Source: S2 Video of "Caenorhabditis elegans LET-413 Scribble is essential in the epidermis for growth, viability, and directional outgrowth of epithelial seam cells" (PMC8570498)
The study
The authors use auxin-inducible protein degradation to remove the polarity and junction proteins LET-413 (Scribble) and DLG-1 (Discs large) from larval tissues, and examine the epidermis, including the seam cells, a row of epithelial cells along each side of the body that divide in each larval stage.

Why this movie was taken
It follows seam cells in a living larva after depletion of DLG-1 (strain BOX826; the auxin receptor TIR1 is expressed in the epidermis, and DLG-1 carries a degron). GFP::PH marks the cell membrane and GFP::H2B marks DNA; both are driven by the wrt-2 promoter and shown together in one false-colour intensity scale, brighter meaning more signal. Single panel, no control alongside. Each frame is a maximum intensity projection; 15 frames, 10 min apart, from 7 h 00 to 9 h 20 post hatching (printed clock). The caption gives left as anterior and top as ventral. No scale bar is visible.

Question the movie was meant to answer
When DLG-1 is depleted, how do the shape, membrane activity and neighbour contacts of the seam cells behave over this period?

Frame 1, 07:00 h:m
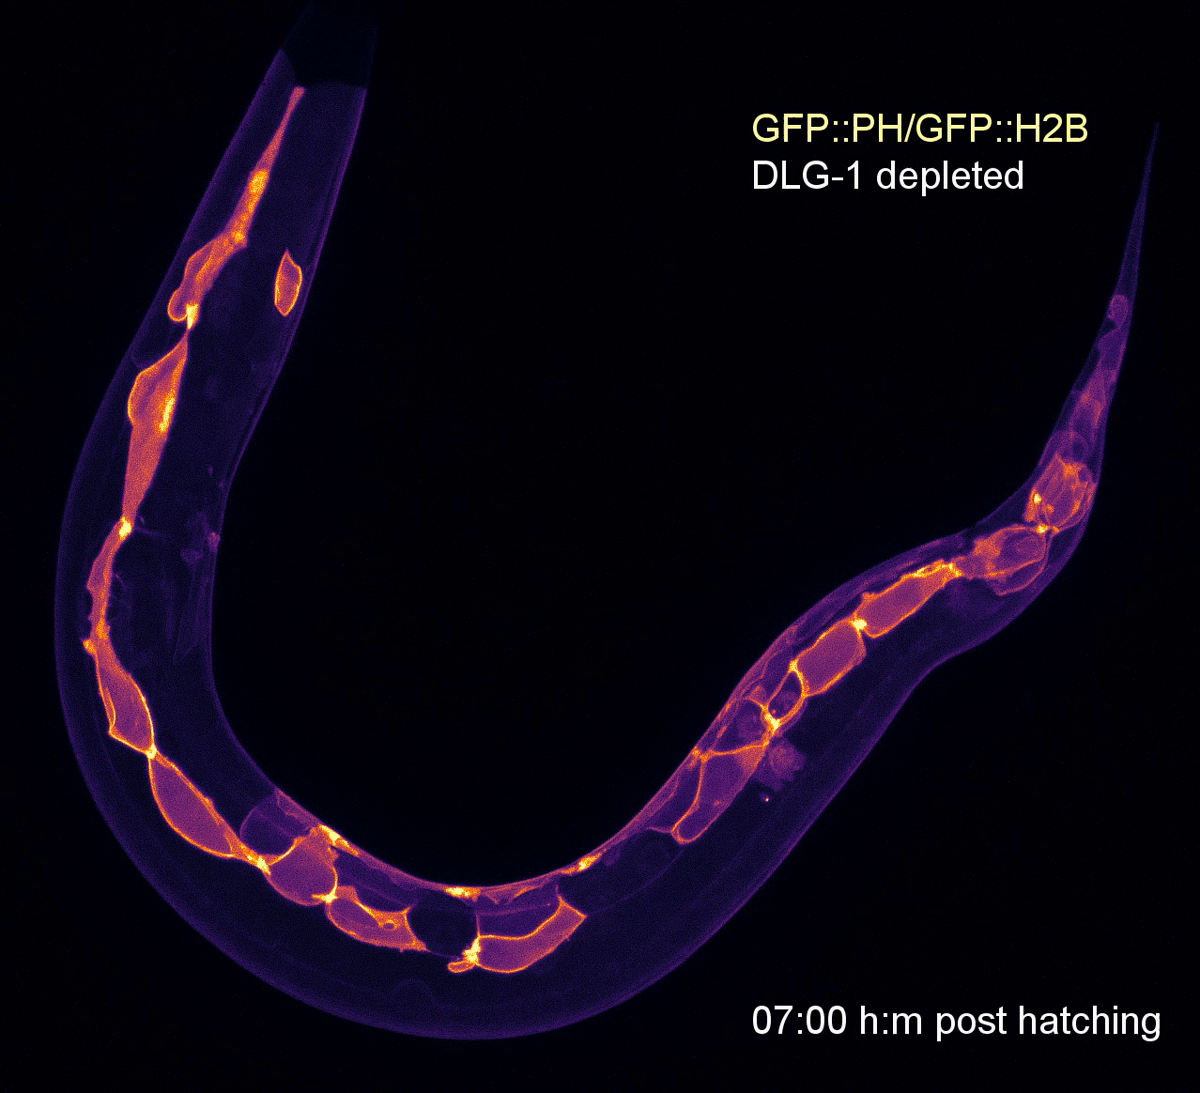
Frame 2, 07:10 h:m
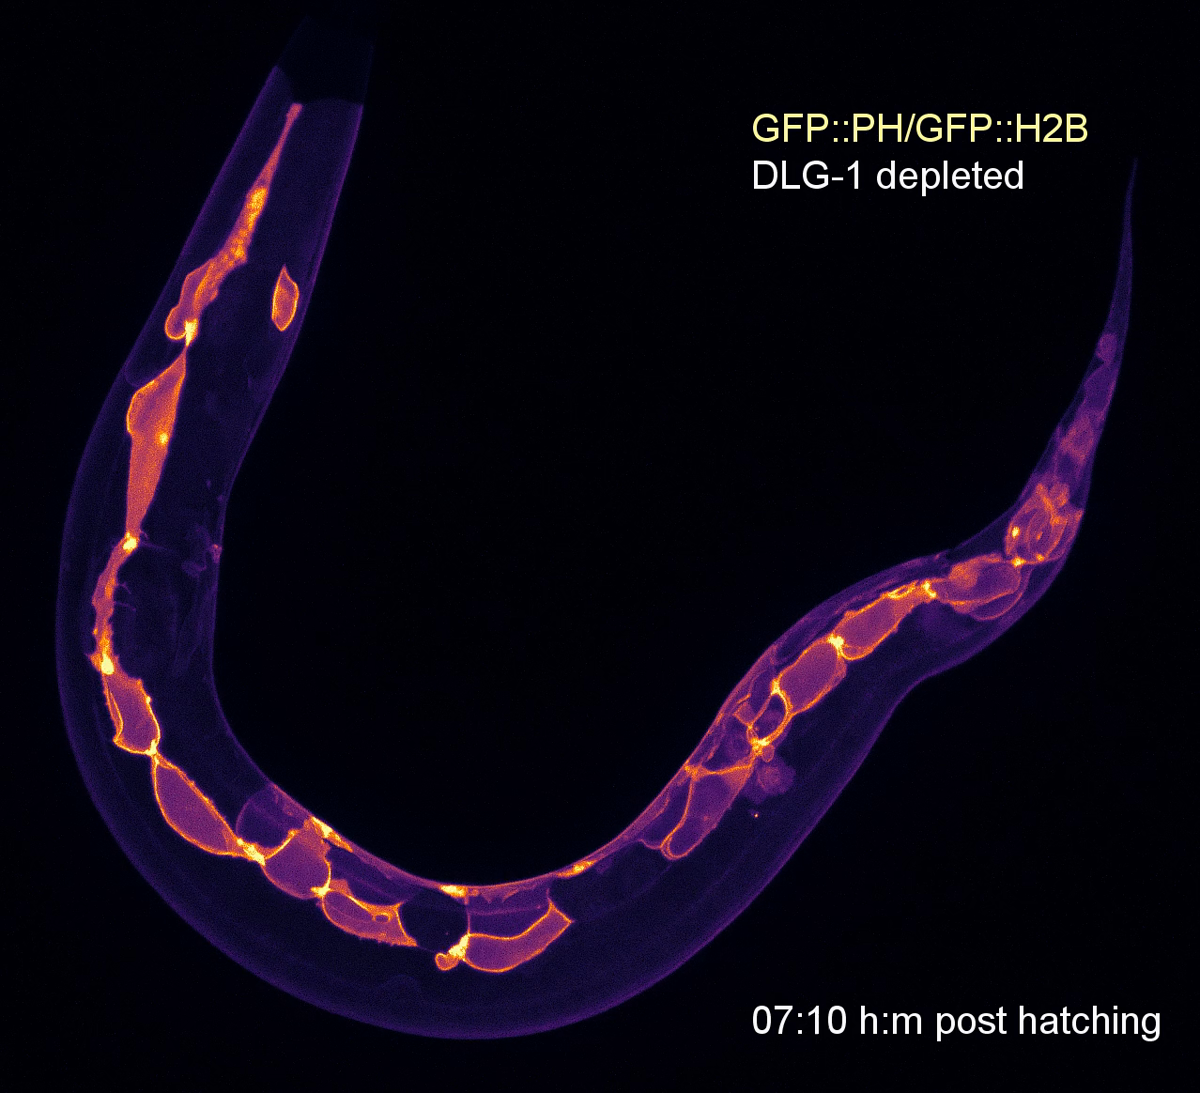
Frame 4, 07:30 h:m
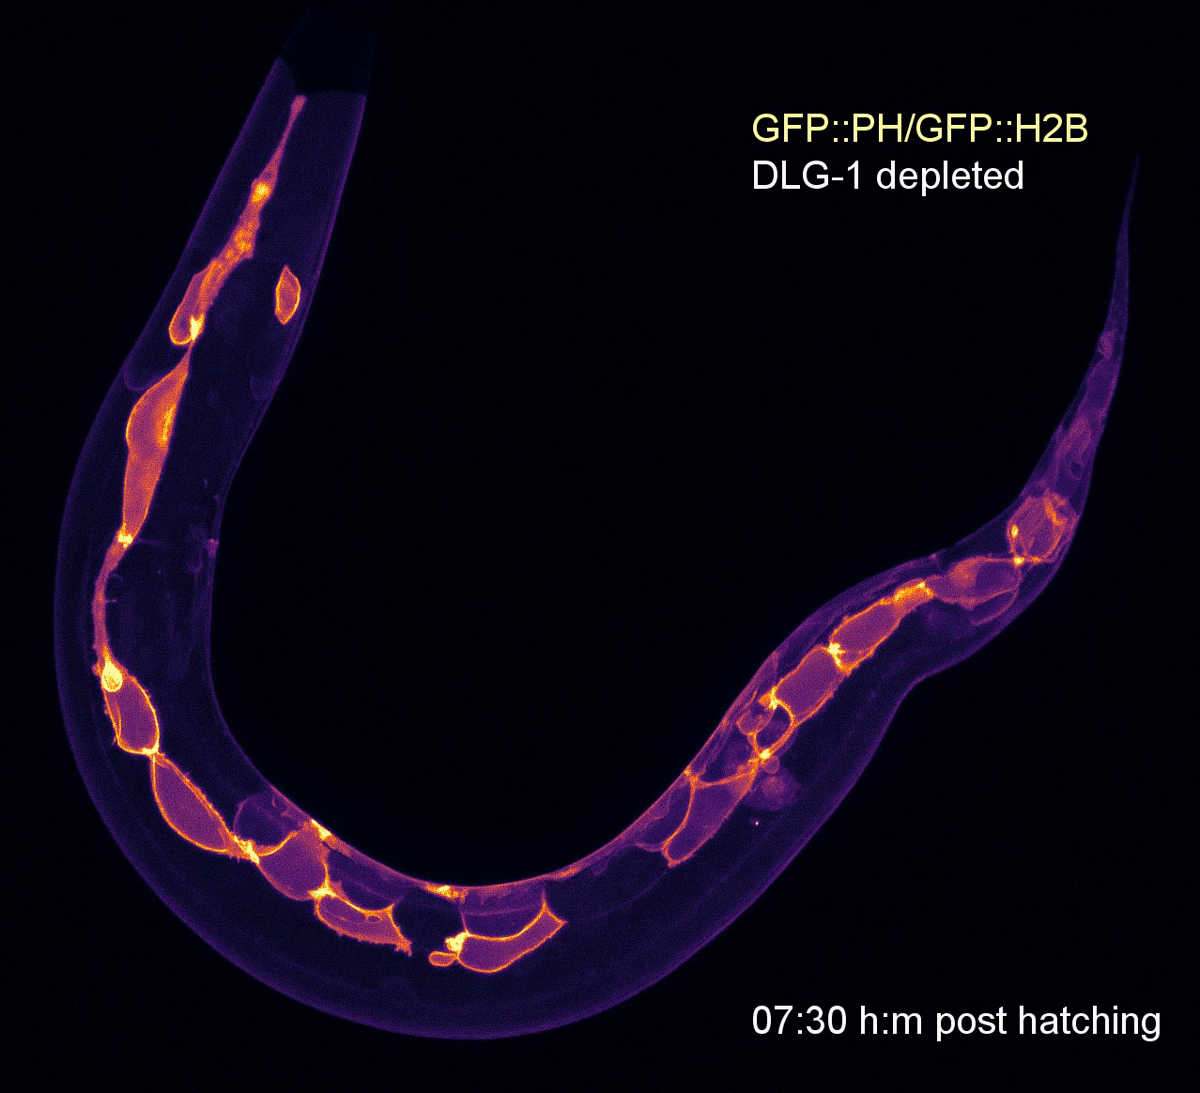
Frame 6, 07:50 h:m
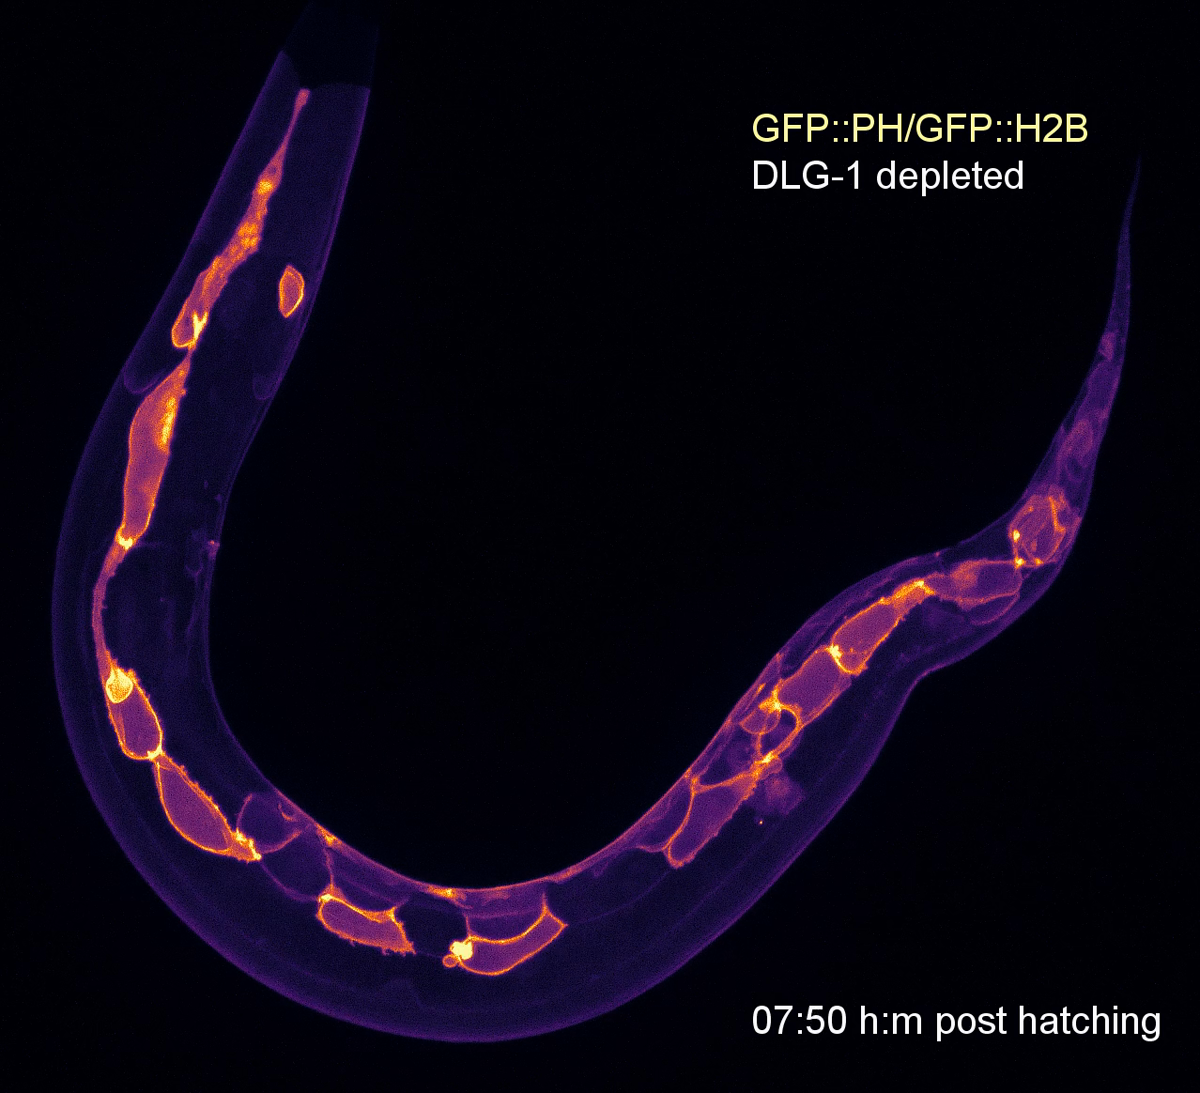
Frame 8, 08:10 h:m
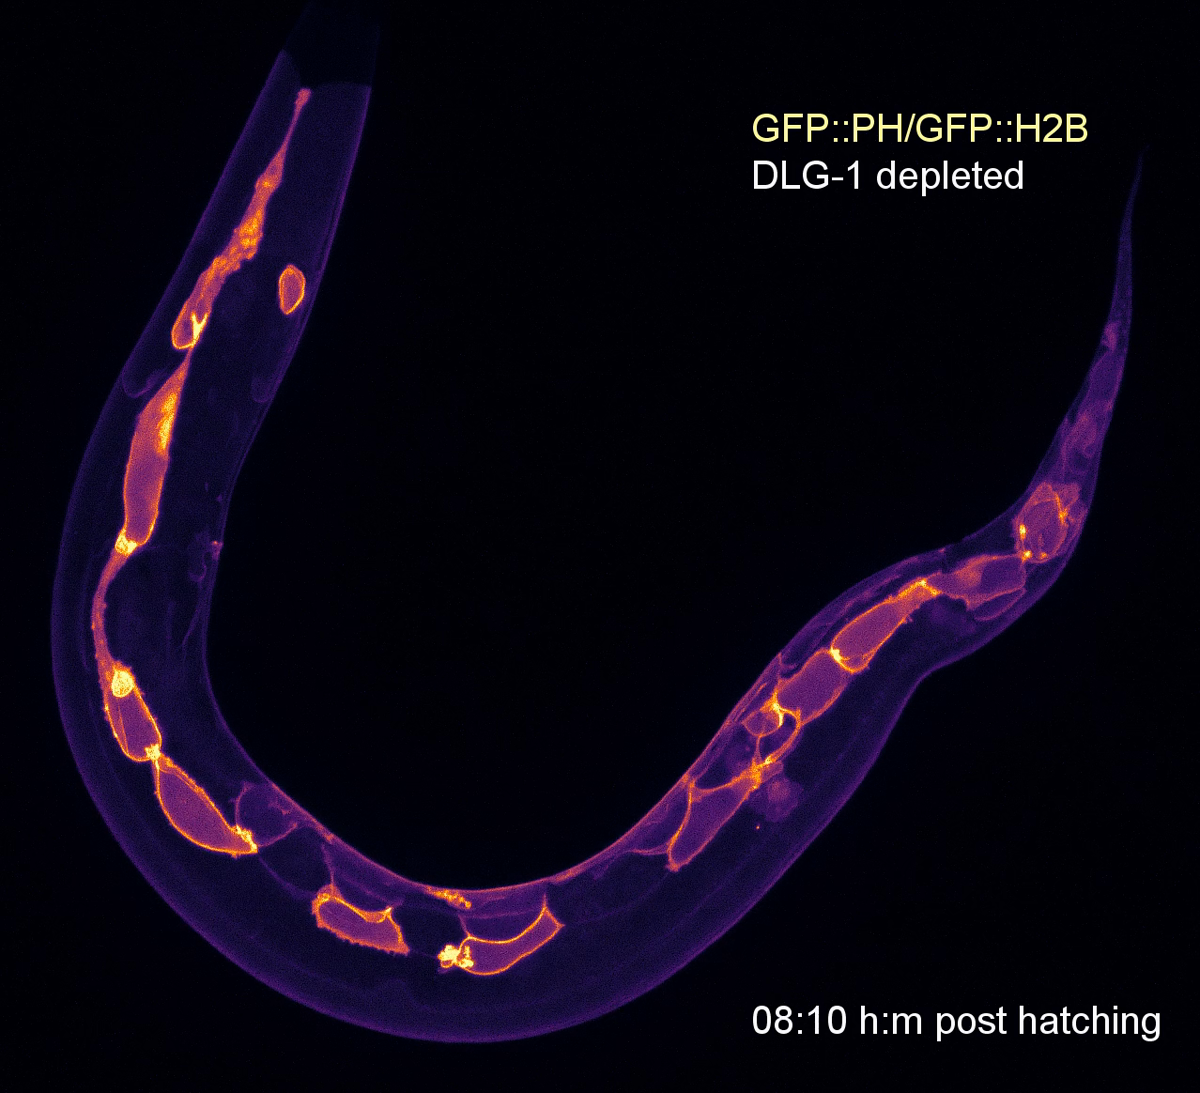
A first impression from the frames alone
The reaching front changes from one hollow lobe to a grape-like cluster to a string of beads, possibly shedding membrane. Seen: one hollow lobe with a bright knot (7:00-7:30) compacts (7:40-7:50), splits into several rounded lobes (8:00-8:10), and ends as small beads, some nearly detached in projection (8:50-9:20). Inference: weak membrane-cortex attachment could cause repeated blebbing, and the last beads could be released vesicles or a pearling tether. Pearling or shedding would differ from simple slow protrusion, and could explain why the front never makes stable contact.

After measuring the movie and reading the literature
Worm skin cell front breaks into membrane beads
In one worm larva lacking most of the junction protein DLG-1, the front of one skin cell changes over about two hours from a single sac into a cluster of small membrane-bound beads; these are blebs the authors already reported, and the movie does not show any bead breaking free.

Seam cells are a row of skin stem cells. After the first larval division the anterior daughter fuses with the surrounding syncytium, and the remaining cells must reach across the gap to touch again. This movie shows one larva in which DLG-1, a junction scaffold, has been largely removed.

What could not be tested comes first. There is no actin or myosin signal, no fast imaging, no photobleaching and no matched no-auxin movie. So the proposed cause (weak membrane-cortex attachment) and shedding are untested, and the movie alone cannot show that DLG-1 loss is responsible.

What is seen matches the first reader's description, at 1 of 6 gap-facing fronts. A single hollow lobe sits next to a very bright knot (07:00-07:30), rounds up (07:40-07:50), becomes several lobes (08:00-08:10), and ends as a row of beads. The tip pulls back about 12 pixels, then advances about 26 in the last 80 minutes. The bright knot shrinks while signal elsewhere stays level.

Do beads come off? None is seen leaving. A path of signal joined the leading bead to the cell in 15 of 15 frames (84-153 grey levels), whereas the same measure across the visible gap to the neighbouring cell gave only 24-34. Against this, the link weakened late: the leading bead fell to 84, and the hollow bead's direct link fell from about 127 to about 70 in the last two frames, with a local gap beside it. A projection cannot separate touching from connected. Pearling is also possible, but a cluster came first and the beads are unequal. Bright bodies overlying the cell leave open that some of this is old contact membrane being taken up.

The idea that beading explains failed contact is not supported: the beaded front advances, and fronts without beads also stay apart. The one other movie, wild type, shows fronts joining with no bead cluster, but with different imaging and for about half an hour.

The paper already reports the phenomenon. Its text cites this movie for small protrusions and/or blebs, Fig 6G shows a similar hollow cluster with blebs in 5/6 animals, and the reviewer reply calls them membrane-enveloped blebs, never observed after LET-413 depletion. Figs 3-5 and S2, S4 and S5 Figs add no case of this front. What is left as new is the time order at one front. Related work on pearling swellings and worm vesicle release concerns other systems.

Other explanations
Probabilities overlap because these can coexist.
1. Shed vesicles (about 10% for at least one bead; 0 beads seen leaving). For: weaker links in frames 14-15, pieces at high threshold, a local gap of 31-45. Against: links stay well above the gap control and no bead drifts away. A released bead that still touches would look the same.
2. Pearling of a thin tether (about 10%). For: the final row points to the neighbour, where a faint line lies in early frames. Against: cluster came first, beads are unequal and side by side, and no uniform tube is seen breaking up.
3. Membrane left from loss of the anterior sister or its contact, partly taken up (about 20%). For: the knot is there from frame 1; bright bodies overlie the cell in frames 7-8 and a spot stays inside its outline in frames 9-15; front A has a bright patch where a neighbouring cell faded. Against: a projection cannot tell inside from above or below, and the sister's fusion at front D is before the movie.
4. Cross-sections of one folded ruffle (about 10%). Not excluded by a projection; isolated rings in frames 13-15 speak against it.
5. Normal protrusion or artefact (under 5%). S1 fronts do not look like this, with the caveat of different imaging; no repeated frames or global fading.

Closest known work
Nearest: PMC8570498 (source; passages and figures opened). Same cells, depletion and blebs. Left as new: only the time order at one front.
PMC9950420 (passages opened): a tension jump gives pearl-like swellings on membrane tubes, a step to migrasomes. Cultured cells and model tubes, no DLG-1.
PMC10082395 (passages opened): worm embryos with defective flippase TAT-5 release PH-marked vesicles, tested with degron reporters. Different tissue and gene.
PMC6391022 (search abstract only): zebrafish germ-cell blebs fill by cytoplasm inflow.
PMC7755398 (search abstract only): PAR-6/PKC-3 depletion in larval epidermis; no bead front in the abstract.

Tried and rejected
General bleaching as the cause of the fading knot: rejected, animal-wide bright signal is stable. Repeated or spliced frames: rejected. Automatic body-front and protrusion length: too noisy (-1 to 32 px), not used; the neighbour-tip value sits at the window edge in the early frames, so gap width is not claimed. First continuity test picked the neighbour in frames 1, 3 and 6; repeated with the tip position fixed and a gap control. Nine literature searches returned no DLG-1-dependent bead shedding in seam cells.

